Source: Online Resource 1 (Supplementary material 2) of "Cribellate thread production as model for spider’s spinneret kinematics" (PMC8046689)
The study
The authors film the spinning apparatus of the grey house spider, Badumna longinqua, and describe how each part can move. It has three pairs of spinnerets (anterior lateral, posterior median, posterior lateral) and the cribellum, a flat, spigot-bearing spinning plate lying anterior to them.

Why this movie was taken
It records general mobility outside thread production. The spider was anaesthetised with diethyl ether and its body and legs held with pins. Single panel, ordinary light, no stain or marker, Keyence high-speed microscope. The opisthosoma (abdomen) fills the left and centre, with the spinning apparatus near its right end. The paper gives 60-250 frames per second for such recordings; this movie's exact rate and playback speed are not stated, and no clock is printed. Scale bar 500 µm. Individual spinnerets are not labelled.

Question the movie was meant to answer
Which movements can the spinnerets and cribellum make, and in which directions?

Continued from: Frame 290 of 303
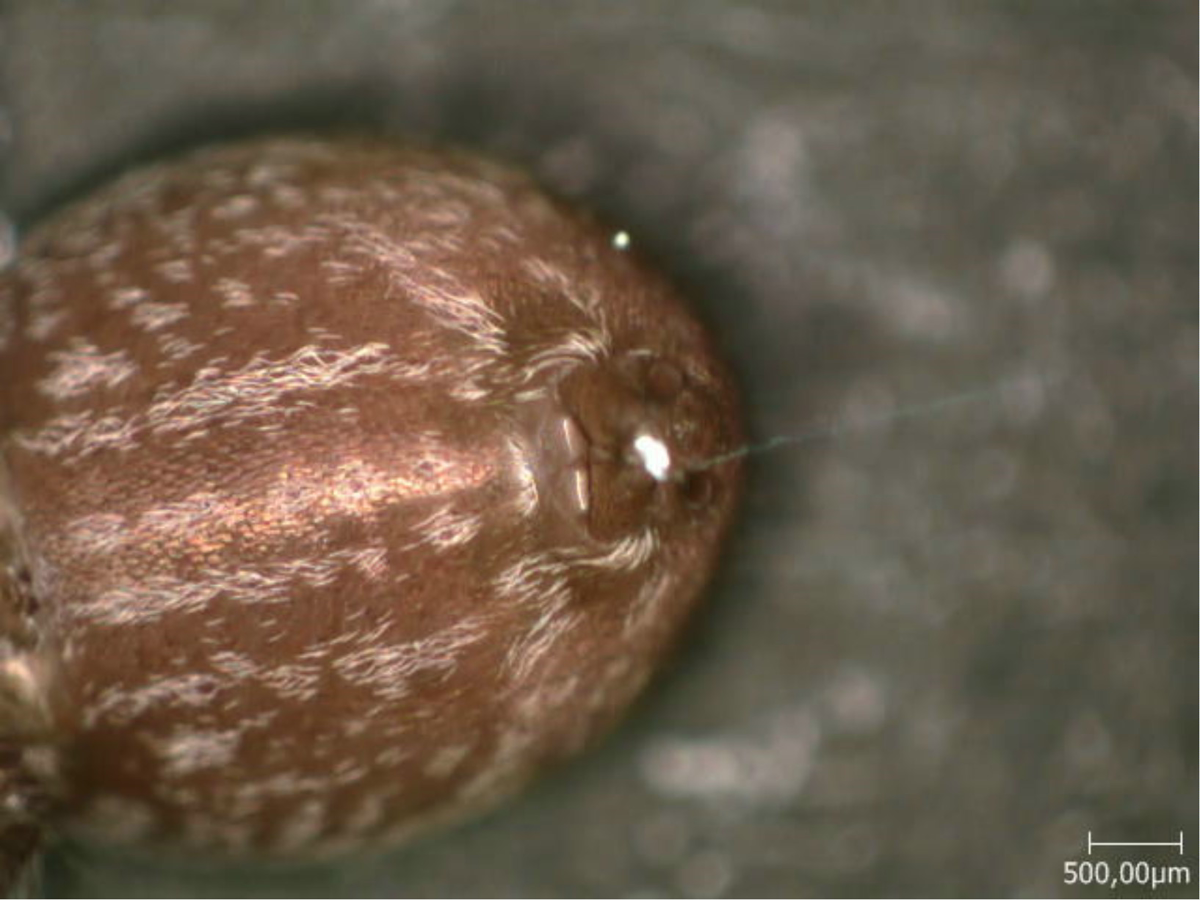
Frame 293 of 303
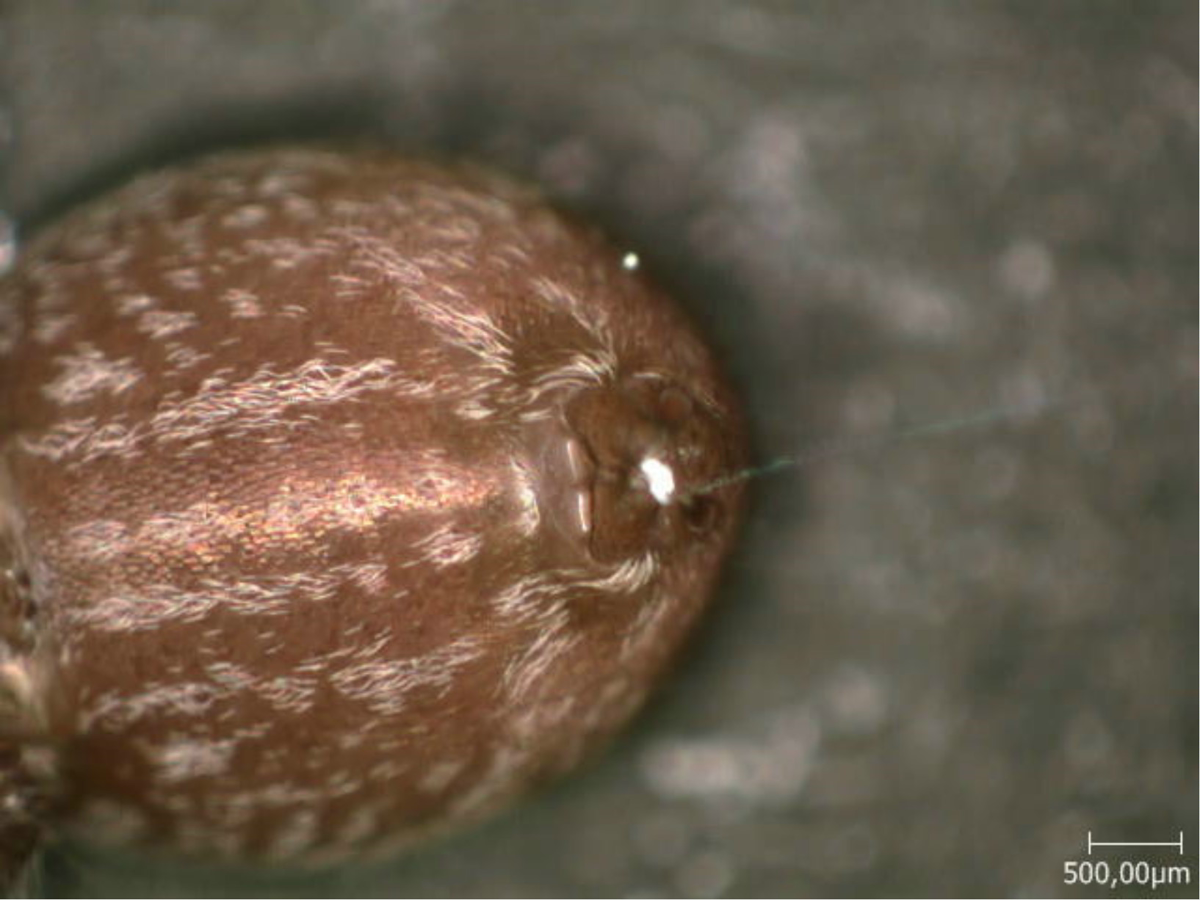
The abdomen keeps pivoting sideways at the pedicel while the spinning apparatus holds its closed stance. Its rear end travels about another 0.13 mm at a nearly constant pace and its front hardly moves. A steady swing like this is more easily explained by continued pedicel muscle action than by a single recoil that should slow down, though slow release of strain against the pins remains possible.

The probable anterior lateral pair stays nearly closed, and the two bars of the probable cribellum remain narrow and bright at the same distance behind the abdominal hairs, so neither spinneret bases nor plate is clearly being driven. The probable posterior lateral ends stay in place but become less distinct, more so on one side; slight withdrawal or changed lighting could explain that.

The probable silk line shifts almost parallel to itself with the abdomen, even about 1.5 mm out. It is therefore probably a trailing strand without a fixed anchor nearby, and new spinning is still not evident.

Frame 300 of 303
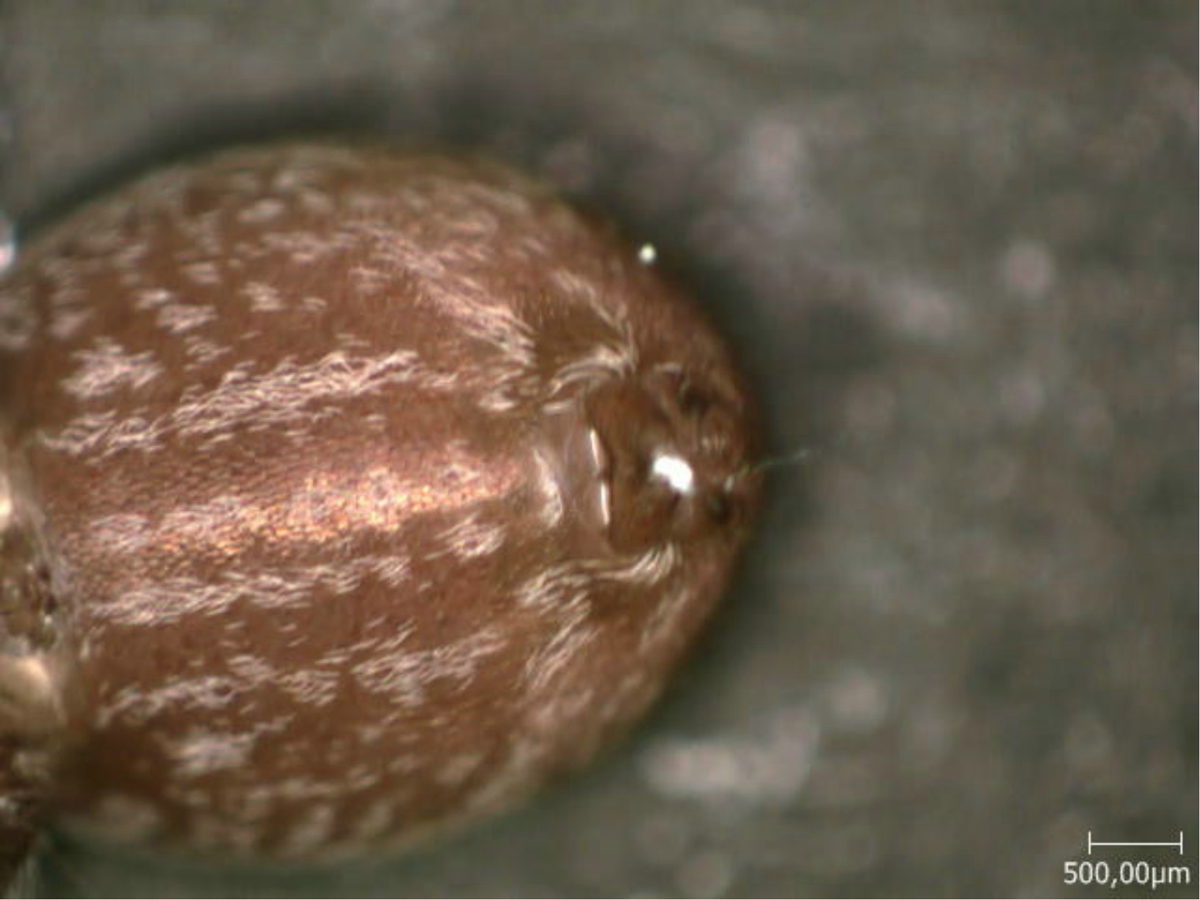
The abdomen's sideways swing slows, stops and turns back, so the pedicel is not simply driving it one way. Alternating muscles on the two sides could do this, although elastic return against the pins remains possible. Meanwhile the whole abdomen, front included, shifts rearward by roughly 0.1 mm, bringing more of its front attachment region into view. A pure pivot cannot explain this; the pedicel has probably extended or tilted, or the body has slipped slightly against its pins.

The spinning apparatus rides along nearly unchanged. The probable anterior lateral pair stays almost closed and the probable cribellum keeps its position behind the abdominal hairs, its bars ending narrow and bright. The probable posterior lateral ends become dark and distinct again on both sides with little change in position, so their earlier fading was probably lighting or angle more than withdrawal.

The outer part of the probable silk line vanishes as the swing slows, probably because the strand slackens or leaves the light or focus.

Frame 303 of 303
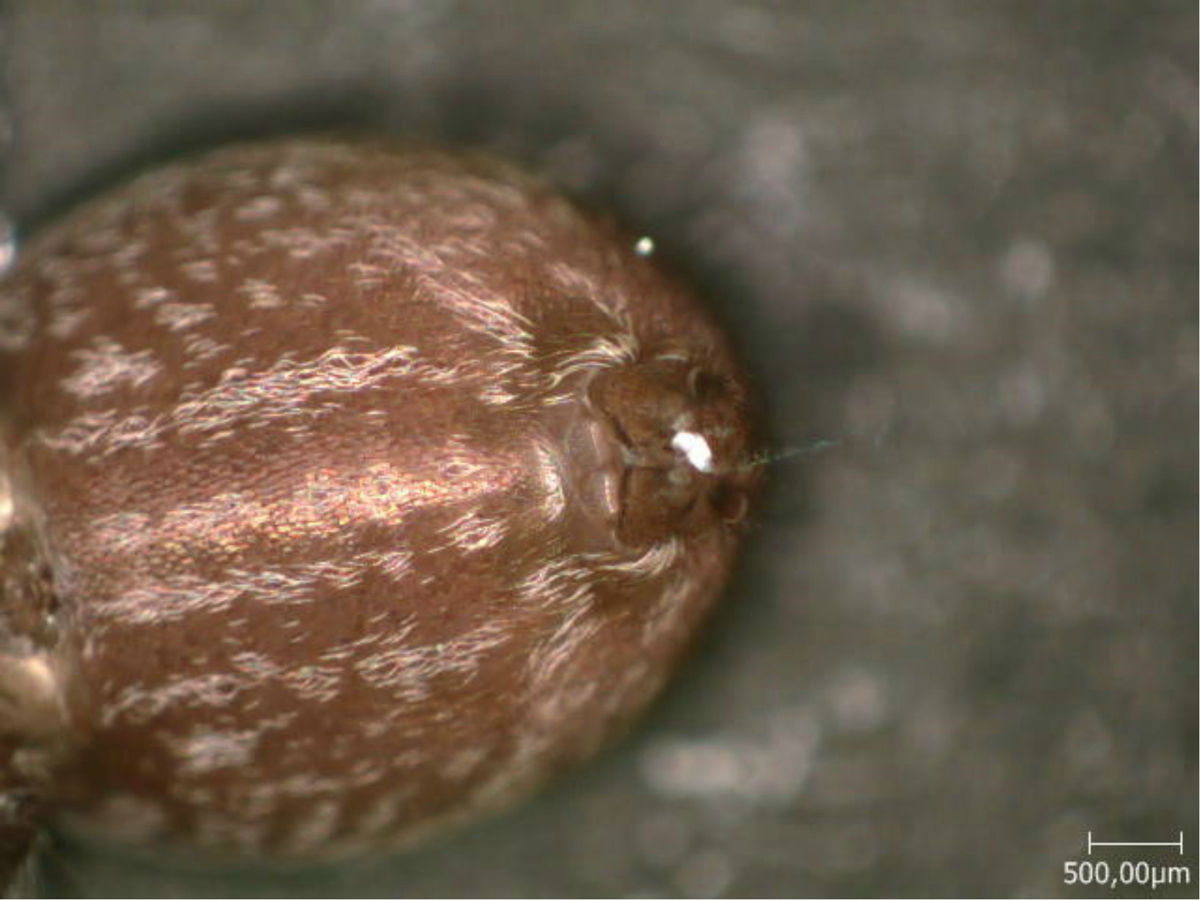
The spinning apparatus slackens and opens again as the abdomen almost comes to rest. The bases of the probable anterior lateral spinnerets slide rearward by about 0.05 mm relative to the abdominal hairs, fairly evenly through the interval, and a cleft of pale tissue opens between them at the front. Muscles holding them forward probably relax, letting the soft cuticle unfold, although active opening muscles could contribute. The probable posterior lateral ends remain in view, one as a clearer ring, so the rear pair need not withdraw when the front pair opens.

The two bars of the probable cribellum dull as the bases slide back, one more than the other, while the plate itself stays nearly in place. The abdomen moves only about 0.04 mm, so lighting changes from its movement are an unlikely cause. This favours a plate tilted by its connection to the spinneret bases, without excluding muscles of its own.

The bright spot travels rearward with the spinnerets, while the probable silk line is slightly easier to follow, without clear new spinning.

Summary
The spider's spinnerets are jointed appendages that carry silk outlets. Muscles probably swing them, with haemolymph pressure helping extension, and under light ether they still move without the combing legs. Times are frame numbers because the playback rate is unknown.

From a compact posture (1), the probable anterior lateral pair parted, at first mainly on one side, and closed repeatedly (1-64). One probable posterior lateral spinneret swung out and flipped toward the ventral side while its partner lay splayed (64-73). Both then extended with a lag and withdrew separately (73-132). The bases crept forward, then both sides swung forward and ventrally (132-170). The posterior group gathered behind a still front pair (170-208), and the front pair slackened and turned (208-238). The rear cluster loosened and the apparatus opened rearward (238-276), swung forward (276-284), eased back while closing (284-287), held its stance while the abdomen swung (287-300), then slackened and reopened (300-303).

The two-part probable cribellum repeatedly slid and changed its reflection, usually when the spinneret bases moved. Pale strands, probably silk, bridged the front tips when they parted; the trailing silk line showed no clear new spinning.

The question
The movie answers partly. The probable anterior lateral spinnerets move toward and away from the midline (1-46, 238-287) and fore and aft at their bases by about 0.05-0.15 mm (20-37, 64-73, 122-170, 261-276, 300-303). The probable posterior laterals extend outward and fold back, singly or together (64-132), and swing ventrally (72-73, 157-170, 276-284). The rear group gathers at the midline (170-208). The probable cribellum slides by about 0.1-0.15 mm (30-32, 64-73, 157-165) and appears to tilt, sometimes one half at a time (170-208), though whether actively is unresolved. The posterior medians cannot be followed individually, and one viewing direction leaves joint angles, twisting and vertical range unmeasured. Abdominal movement and the unlabelled anatomy add uncertainty.

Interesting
First, the probable cribellum's reflection usually changes when the spinneret bases move, which suggests coupling (moderate confidence), but not in a one-way manner. Its bars dulled during one forward movement (132-140) and flashed during the next (157-165), and one half dulled while the bases were still (170-208). Two reflecting angles, separately tilting halves or the plate's own muscles could explain this. Moving the bases by hand in a relaxed or freshly dead spider, with side-view filming and micro-CT of muscle attachments, would test it.

Second, one probable posterior lateral spinneret can extend or fold while its partner does not (64-105). Side-specific muscle control, perhaps gating shared pressure, could let each side place silk separately (fairly confident of the asymmetry, less of the mechanism). Muscle recordings with abdominal pressure measurement could separate these.

Third, the spinnerets hold a nearly fixed closed stance while the abdomen swings and turns back (287-300). Aiming by the pedicel may therefore be separable from spinneret posture (low to moderate confidence, because pin recoil is possible). Recording pedicel muscles and measuring forces on the pins would help.

